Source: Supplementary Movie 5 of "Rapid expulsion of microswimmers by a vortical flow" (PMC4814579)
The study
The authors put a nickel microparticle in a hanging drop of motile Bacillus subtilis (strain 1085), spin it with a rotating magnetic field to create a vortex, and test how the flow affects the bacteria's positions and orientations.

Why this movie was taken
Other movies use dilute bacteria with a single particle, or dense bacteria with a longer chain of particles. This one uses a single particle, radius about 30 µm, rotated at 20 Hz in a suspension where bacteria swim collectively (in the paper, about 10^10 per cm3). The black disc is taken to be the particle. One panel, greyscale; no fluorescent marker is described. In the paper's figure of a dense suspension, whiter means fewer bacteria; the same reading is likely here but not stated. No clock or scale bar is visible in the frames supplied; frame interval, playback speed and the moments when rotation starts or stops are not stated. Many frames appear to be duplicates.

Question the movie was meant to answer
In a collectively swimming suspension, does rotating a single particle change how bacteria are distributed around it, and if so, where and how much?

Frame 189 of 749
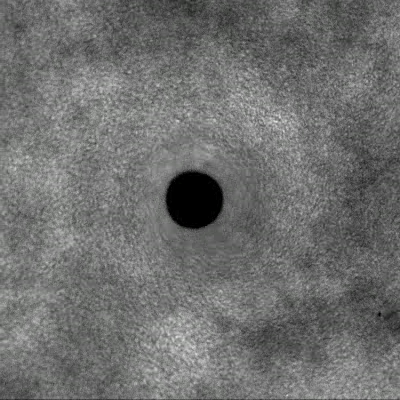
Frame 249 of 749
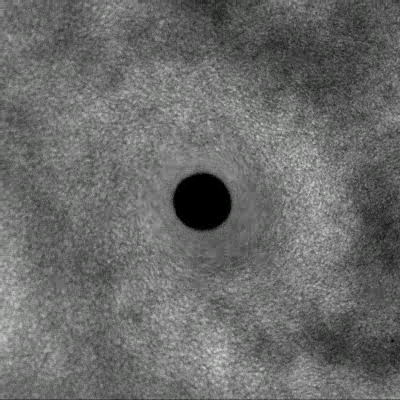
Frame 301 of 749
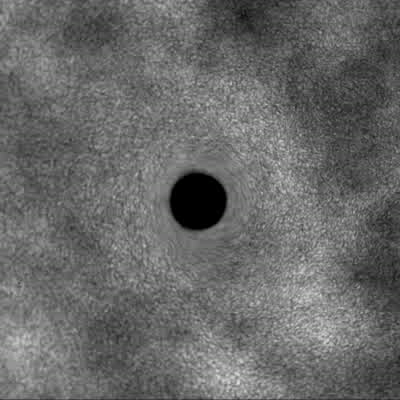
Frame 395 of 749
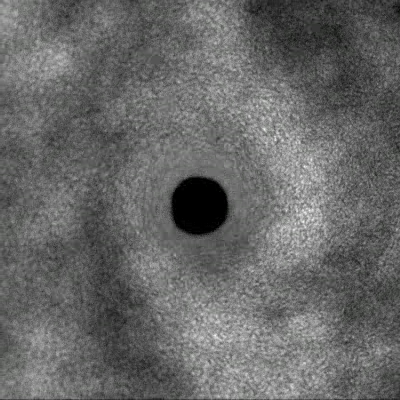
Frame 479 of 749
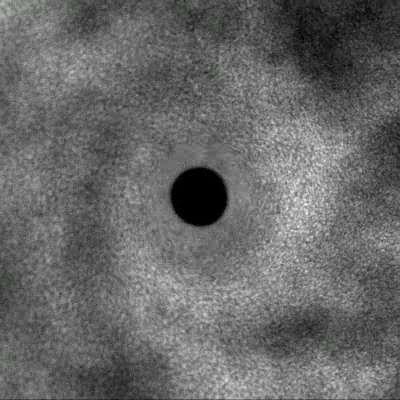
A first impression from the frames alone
The pale ring is a zone spared from outer crowding, not a zone that empties. Seen: the pale zone is one-sided at frames 395-479, an arc at 541-585, and a complete but uneven ring by 745-749. Its average grey hardly rises (about 7% by the earlier notes), while most of the outer suspension darkens by about two fifths. The vortex is present within a few frames of frame 25, but the pattern takes hundreds of frames to form. Inference: the contrast comes mostly from exclusion of an increasingly crowded phase, as if the shear zone resists entry by dense collective swarms, rather than from expulsion of the cells first present. Shear-driven outward swimming would be one cause; another is that shear breaks up the alignment needed for dense patches to form or persist there. The second possibility differs from simple expulsion.

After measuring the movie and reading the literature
Pale ring stays steady while surroundings darken
In one movie of a crowded bacterial drop, the pale ring around a spinning bead stands out mainly because the surroundings grow darker while the ring only lightens slightly, and dark patches do pass through the ring; why the surroundings darken could not be determined.

What cannot be settled comes first. There is no stationary-particle control, no density calibration and only about 22 frames before rotation. The cause of the outer darkening is therefore untested, and everything here rests on one movie.

The first reader's observation holds. Recentred on the particle, the annulus at 3-4 radii stays nearly level (about 124 to 131-134 grey) while 5.5-7 radii falls from about 127 to 73. By sector, the ring lightens in 13 of 16 (mean log change 0.089) and the outside darkens more than the ring in 16 of 16. The contrast is centred on the particle: 0.58, against a median of 0.09 for 100 shifted centres. It starts one-sided and closes into an uneven ring. Weighted by area, the ring's loss is about 5% of the gain between 4.5 and 7 radii, so if grey tracks density, cells leaving the ring cannot account for the dark surroundings.

The interpretation holds in part. Contrast arising mostly outside is what the grey values show. Strict exclusion is not: darkness rises and later falls in 15 of 16 ring sectors, and one dark sector is carried round through the ring over frames 300-650. A weaker version, in which shear erodes patches that enter, survives. Supporting it, the ring was darkening before rotation and levelled off afterwards, but such slopes occur in 12% of windows. Loss of collective motion inside the ring was not demonstrated.

Is the darkening independent of the rotor? The whole-field rate is similar before and after onset, but beyond 7 radii it rises about fourfold, and short-window scatter exceeds these differences. I draw no conclusion. Oxygen-driven crowding is known at this density but is usually slower. Focus or gain drift is a serious rival: the particle's apparent radius grows and texture coarsens in ring and outside alike. If the darkening is optical, the ring is emptying after all.

The one other dense recording (a chain, shown as Movies 3 and 4) lightens inside with almost no change at the outermost annulus. So a ring spared from outer darkening is not general here. At frame 385 its real-time version has lost only 0.08 inside, comparable with this ring. This movie probably lasts 7-20 s (inference), whereas dilute cells need about 60 s to halve at 3 radii. A weak ring loss is therefore ordinary.

The paper reports a small depletion zone weakened by collective motion and plots nothing from this movie. Most likely this is known expulsion, early in its course, against a darkening background of unknown cause.

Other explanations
1. Optical drift (focus, drop curvature, gain) causes much of the darkening and the ring really empties: 25%. For: apparent particle radius 28.0 to 29.7 px; texture coarsens in ring and outside alike, lag-2 autocorrelation about 0.15 to 0.33; removing the whole-field change of 0.38 would leave a ring loss near 0.47. Against: patches move with the flow; a corner brightens.
2. The shear zone keeps out or dissolves dense patches (first reader): 15%. For: 3-4 R was darkening before rotation (+0.00070 per frame) and stops after it (+0.00004), though 12% of 11-frame windows are as steep; patches that enter later clear. Against: they enter in 15 of 16 sectors, so strict exclusion fails. Loss of collective correlation inside the ring was not demonstrated; PIV residual scatter is inconclusive.
3. Rotor-driven secondary flow, or other rotor-linked redistribution: about 7%, inference. The rise beyond 7 R after onset would fit. A uniform dead suspension cannot exclude it.
4. Pure expulsion piling up outside: about 3%, because gain greatly exceeds ring loss if grey tracks density.

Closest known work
Nearest: PMC4814579 (opened), the source: same vortex expulsion and this movie. Left as new: only the split of ring contrast into small ring loss and large outer darkening, in one uncalibrated movie. PMC12806025 (passages read): B. subtilis at 1.2x10^10 per ml forms dark patches by oxygen-seeking and sinking; no rotor, ordered over about 1 h. PMC6470179 (passages read): shear-induced depletion concentrating cells in sheared regions of colonies; opposite sign. PMC548973: tried, not in the open collection. PMC5516866: abstract only, aerotaxis.

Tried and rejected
Claim that darkening is independent of the rotor because it began before rotation: withdrawn; baseline too short and the rate beyond 7 R rises after onset. Uniform dimming alone: rejected, a corner brightens. Clipped-black particle core as gain reference: unusable. Repeated kept frames: none. Timing from wobble: aliased. Speck tracking: failed on a border artefact. Loss of collective correlation by PIV: inconclusive. Grey profiles in dilute Movie 1: not a density measure.

